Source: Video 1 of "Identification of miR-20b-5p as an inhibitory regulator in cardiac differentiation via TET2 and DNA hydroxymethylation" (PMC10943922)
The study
The authors differentiate human embryonic stem cells (H1 line) towards heart muscle cells in culture over 12 days, using three successive differentiation media (I, II and III). They use this system to study how microRNAs and the DNA-modifying enzyme TET2 act in cardiac differentiation.

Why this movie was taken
It is part of the basic description of the differentiation system, before any microRNA or TET2 manipulation is described. It shows living cells after 9 days of differentiation; no treatment other than the differentiation protocol is mentioned. It is a single greyscale panel that looks like transmitted light; the imaging mode is not stated, and no fluorescent marker is mentioned for this movie. No structures are labelled, and the paper does not say what the dark and bright areas are. There is no printed clock or scale bar; frame interval, playback speed and magnification are not given. The file has 173 frames, about 159 of them distinct.

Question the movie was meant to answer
What, if anything, do the cells do over time at this stage of differentiation, where in the field, and with what timing?

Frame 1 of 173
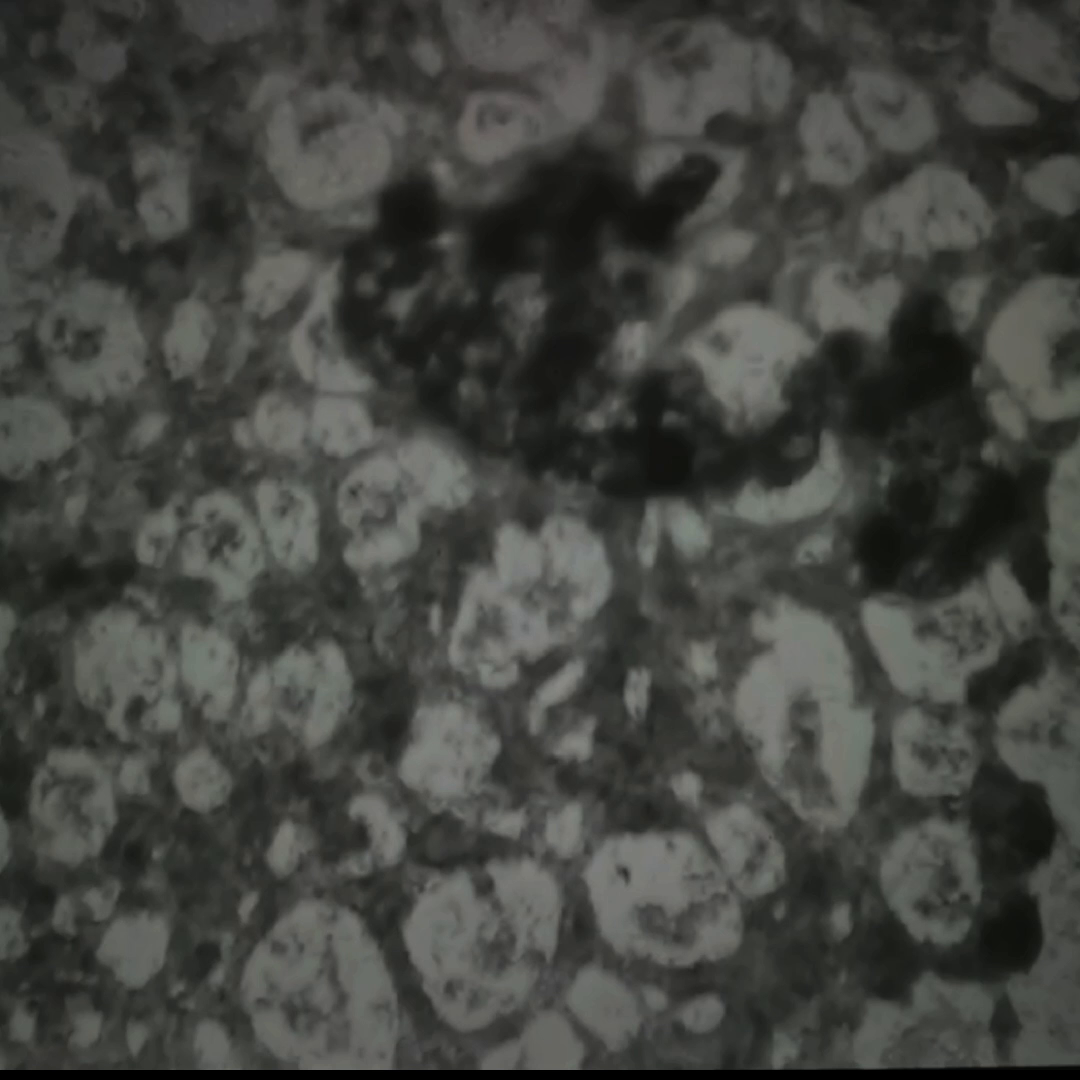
By day 9 of directed differentiation, these H1 embryonic stem cells should have passed through mesoderm and cardiac progenitor stages, and in comparable protocols many are becoming immature cardiomyocytes. Such cells assemble sarcomeres and couple through gap junctions and adhesive junctions. In other cultures at this age, some depolarise spontaneously; each action potential admits calcium, calcium binding to troponin lets myosin pull on actin, and coupled neighbours shorten together. The movie therefore tests whether this tissue contracts on its own, where, and whether separate regions keep one rhythm.

Here the cells form a dense, continuous network around many rounded, paler areas, which are probably thin or cell-poor gaps left as the sheet condensed and pulled together, with some cells or debris inside them. Above the middle of the field and along one side, the culture is piled into opaque masses that pass little light, most simply explained by thick, multilayered aggregates; dense dead material could look similar. The large mass borders several pale gaps, so any shortening should show as movement of those edges. No marker identifies cardiomyocytes, and a single frame cannot reveal beating, so contractile competence is still only an expectation.

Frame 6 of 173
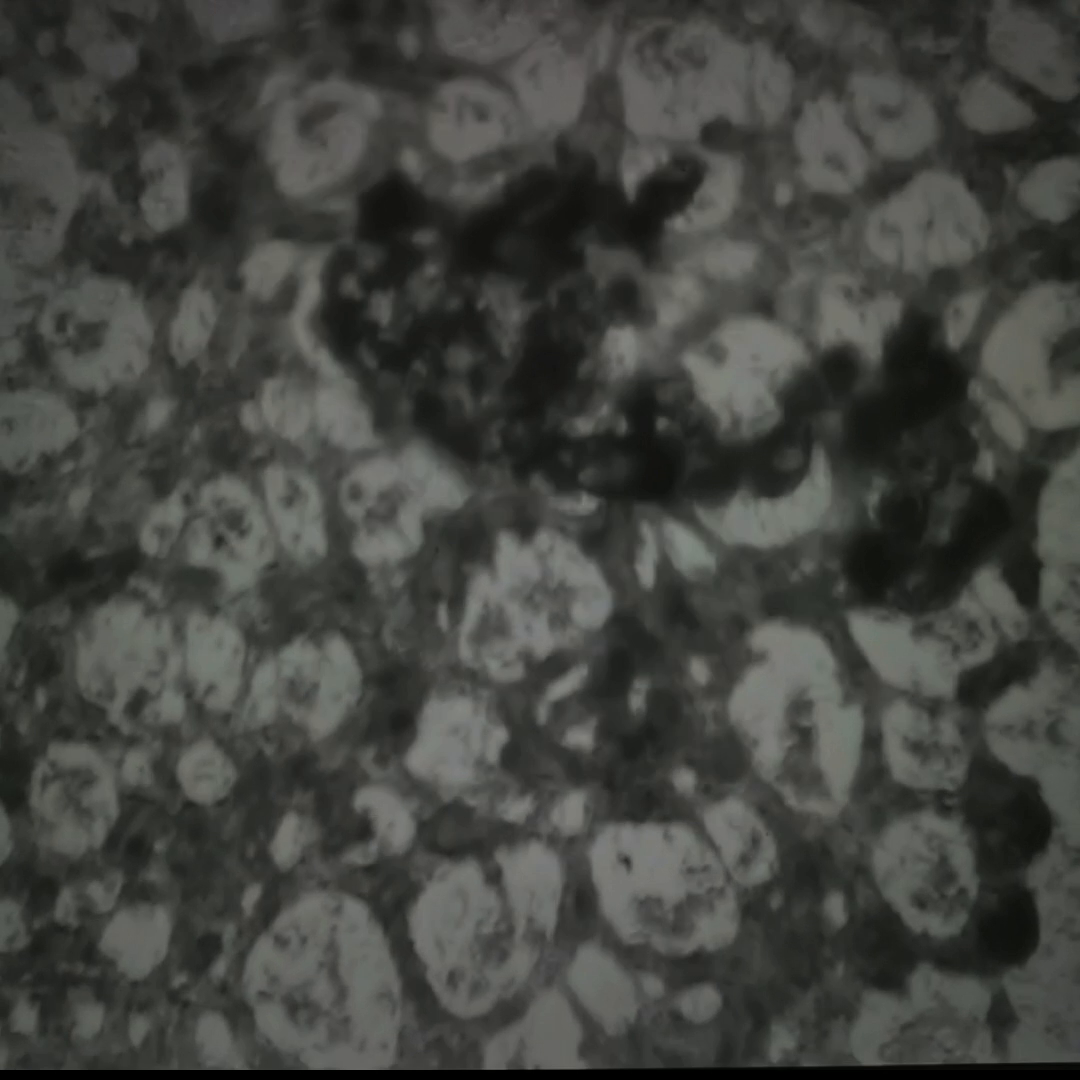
The sheet is deforming quickly and unevenly, the first sign that it can contract. The first three frames are identical, so the sudden start belongs to the recording; once the picture moves, the tissue is already moving. Gaps above the large dense mass start out narrow and reopen, while compression reaches the mass's flank. By frame 6 the mass has been displaced toward the neighbouring sheet and that flank's gap is squeezed to a slit. Gaps just below the mass shrink with it, as the crescent-shaped gap beneath it begins to widen, and farther away a dark strand of tissue nearly divides a large rounded gap.

Narrowing in some gaps while others widen means the tissue itself is deforming; camera shake adds a common drift but cannot do this. If the film plays near real time, the speed suits a calcium-triggered, actomyosin-driven twitch of early cardiomyocytes better than migration or slow condensation, though neither calcium nor sarcomeres are seen. Cells around the gaps probably pull on their neighbours through adhesive junctions, so the mass may be contracting or merely being dragged. No relaxation or repeat has appeared yet, so rhythm remains unproven.

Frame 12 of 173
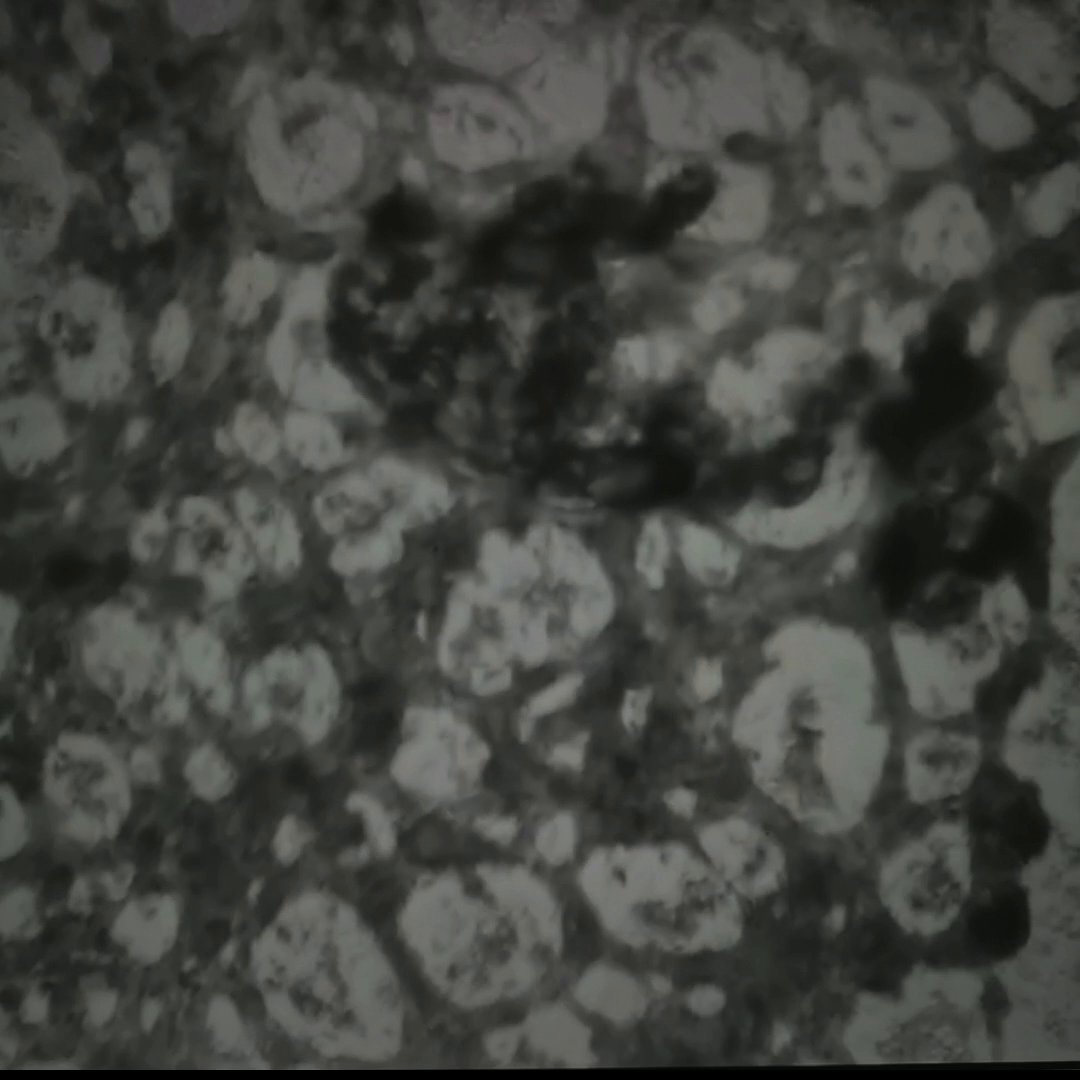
The shortening is leaving the large mass's flank and passing to the tissue below it, so the earlier movement was reversible and one region relaxes while the next contracts. The slit beside the mass reopens into a broad gap, starting right after frame 6. The rounded gaps farther below lag behind: they are smallest around frames 9–11, the strand across one of them is still there at frame 10, and it has withdrawn by 12.

In cardiomyocytes, relaxation follows when SERCA returns calcium to the sarcoplasmic reticulum, a pump shown to work in human stem-cell-derived cardiomyocytes [PMC3069979], and the sodium–calcium exchanger exports it, freeing myosin from actin. Stretched neighbours and matrix probably recoil and help pull the gaps open.

The crescent-shaped gap keeps widening toward the second dense mass, which moves away from the first, and the gaps beyond that second mass begin to narrow. Tissue there may be starting to shorten, or may be pushed by what happens next to it. The regions are therefore out of step with one another. Whether this repeats is still open.

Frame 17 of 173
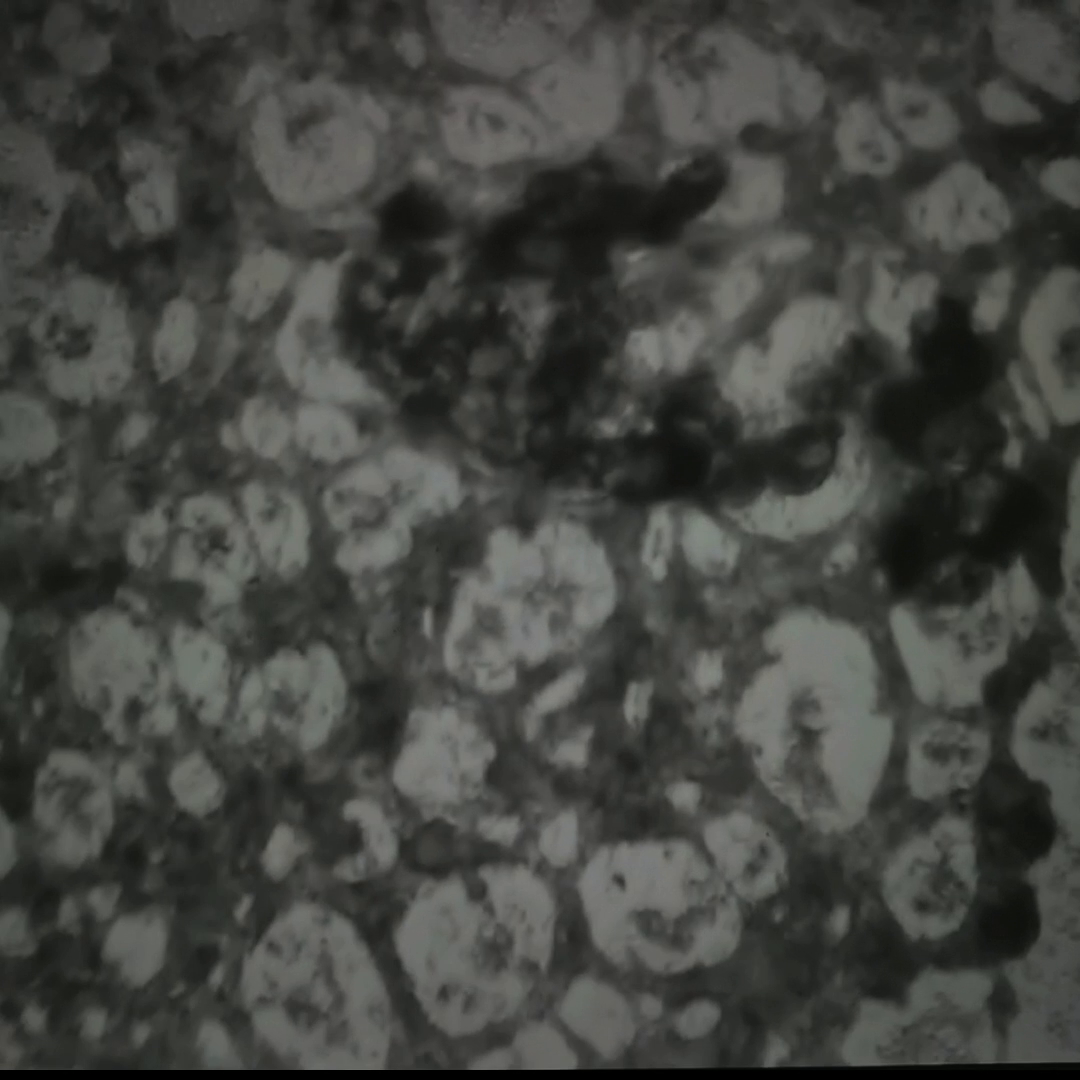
The contraction has moved on to the far parts of the sheet. The reopened gap beside the large mass is at its widest and the single opening farther below is recovering, so relaxation there is holding. Gaps at the lower left are smallest around frames 13–14, those beyond the second mass around 14–15, and those at the upper right are still closing at 17, having lost about a quarter of their area. As they flatten, the second mass shifts upward and the gap below it is drawn into a sharp corner. Tissue at the lower left drifts the opposite way, so this is strain across the sheet and not only camera drift.

The movement slows by about a third but never stops. Cardiomyocytes at or beyond the upper right are probably shortening now and stretching relaxed neighbours through their junctions. Delayed elastic recoil of stretched cells and matrix could add to this, but recoil alone would have to close these gaps strongly just as the flank is most relaxed. Motion by itself cannot separate the two. What looked like a pause beside the large mass is local, not a rest of the whole sheet.

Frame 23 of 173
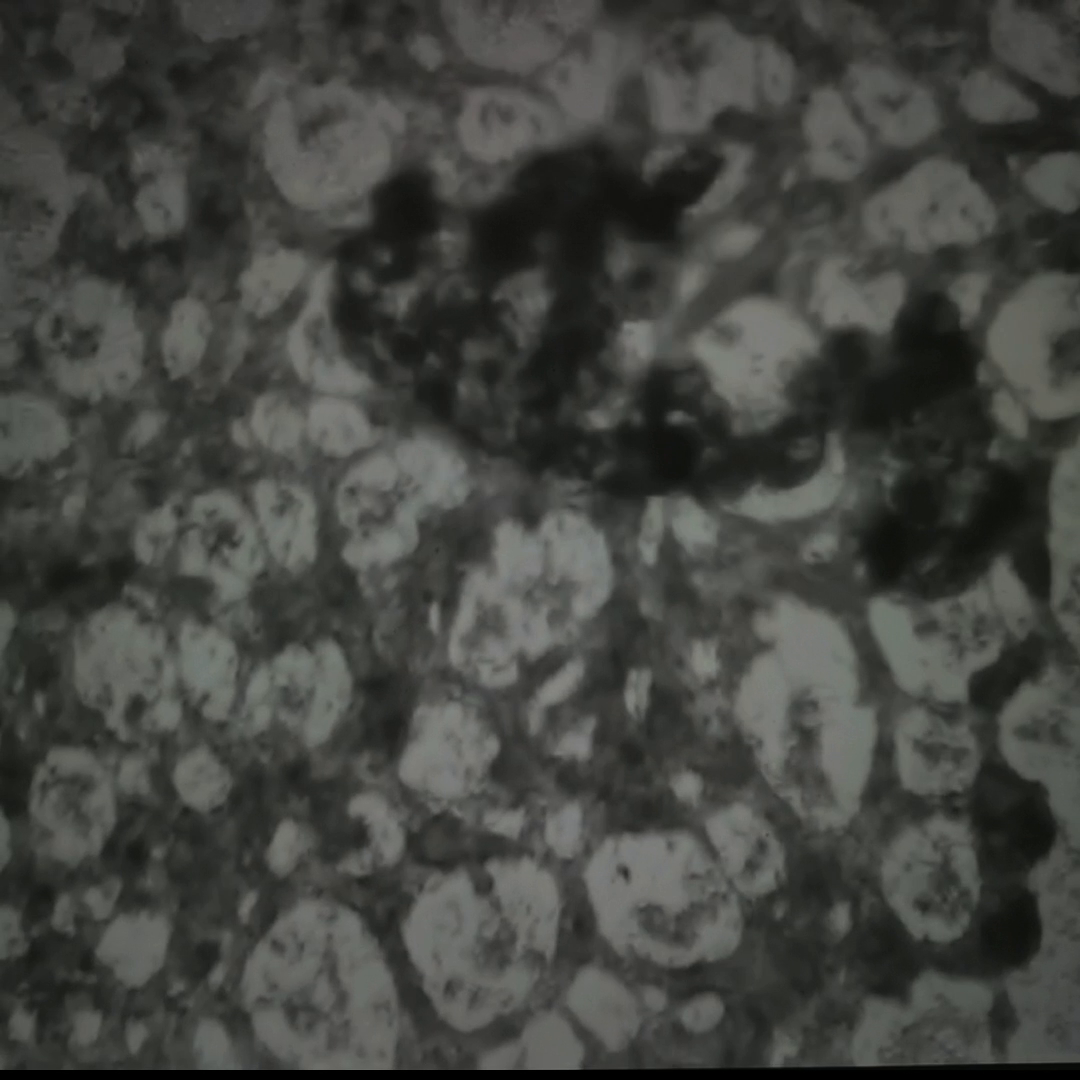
The sheet has come almost all the way back to its opening arrangement, so the contraction repeats, with a cycle of about 22–23 frames. The upper-right gaps are smallest near frames 18–19 and then reopen. Compression next reaches the space between the two masses: the second mass and the gaps around it move toward the large mass, the small openings between them are squeezed around 21–22, and the largest one becomes rounder beside an oblique tissue band that now looks taut. By 23 the gap above the large mass is closing too. The flank gap is only beginning to narrow, and the rounded gap below is open.

Followed from the start, compression has travelled from above the large mass to its flank, below it, out to the lower left and the tissue beyond the second mass, up to the upper right, and back between the masses. This is one turn around the dense masses, anticlockwise as viewed. A wave of excitation circling an obstacle (re-entry) would do this, each turn re-exciting cells that have had time to recover. A single pacemaker with slow spread, or uneven stiffness delaying some regions, could look similar, and one turn cannot decide.

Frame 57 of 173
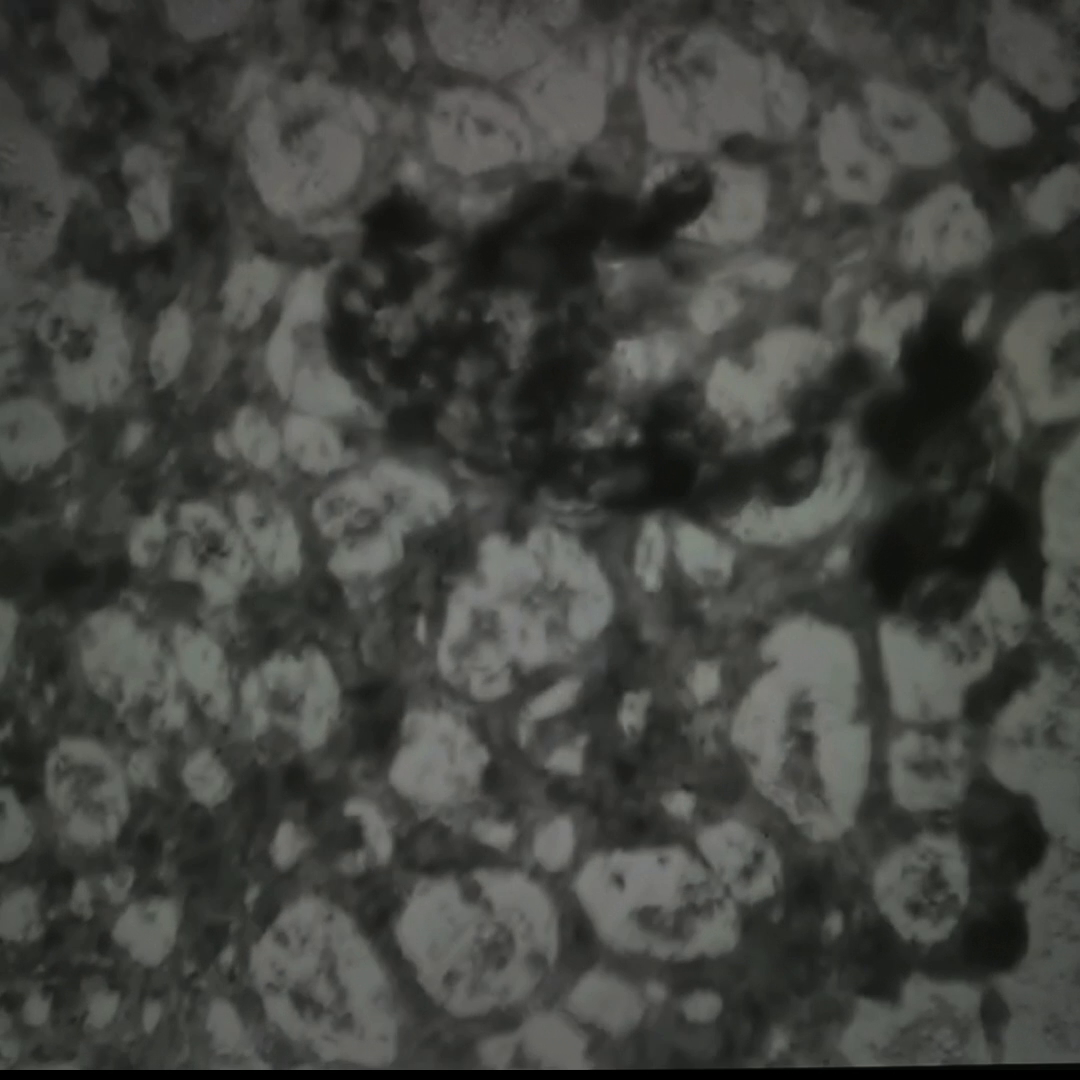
The sheet is beating repeatedly, and the contraction goes around it: at frame 57 the masses and gaps have returned almost exactly to their frame 35 arrangement, a cycle of about 22 frames. Gaps close in turn above the large mass (25), on its flank (29), below it (32–34), at the lower left (35–36), beyond the second mass (37), at the upper right (40), between the masses (43), then above again (48), flank (51), below (54–55) and lower left (57). Each gap loses roughly 15–35% of its area and reopens.

Compression thus makes another full turn around the dense masses, with the last region passing it straight on to the first, and the sheet never falls still. That favours re-entry: action potentials running through coupled cardiomyocytes around a poorly conducting obstacle, perhaps the dense mass. Closed loops of human stem-cell-derived cardiomyocytes can start and sustain such circulating waves on their own [PMC7070090, PMC10850789]. A pacemaker beside a line of block could look the same, and uneven attachment to a rigid surface can make regions move out of step even when their action potentials match [PMC9299844]. Return to the same shape means contraction is being reversed without visible condensation or tearing. The rate in real time cannot be determined.

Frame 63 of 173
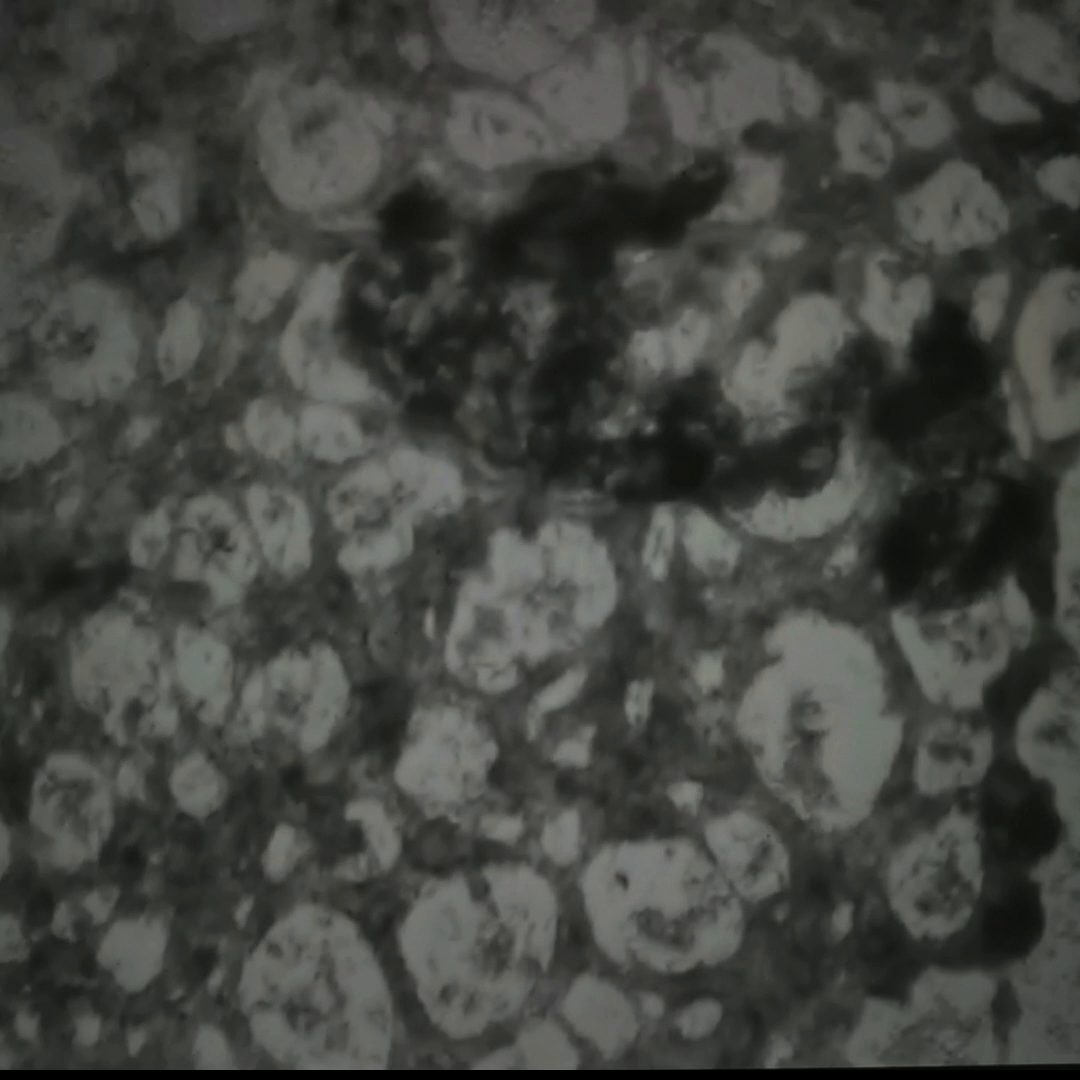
The travelling contraction crosses the tissue beyond the second mass and reaches the upper right. Gaps at the edge beyond the mass are smallest at about frame 58, those nearer the upper right at 60 and the uppermost at 62. Meanwhile the second mass and its surroundings move up and outward, the gap beneath it is drawn into a sharp corner, and tissue at the lower left moves the opposite way. The gap flanking the large mass is at its widest, so cells there are relaxed while those at the upper right shorten.

This repeats the frame 17 deformation two 22-frame cycles later, which supports a stable rhythm. It does not start from a quiet sheet: frame 58 only repeats 57, and movement before and after is continuous. Cardiomyocytes at or beyond the upper right are probably shortening actively and stretching still-relaxed neighbours through their junctions. If the wave circulates, this is not where a beat begins but one station on a loop. Stiffness and attachment also shape where tissue moves, and no electrical or calcium signal is recorded, so a pacemaker here is not excluded.

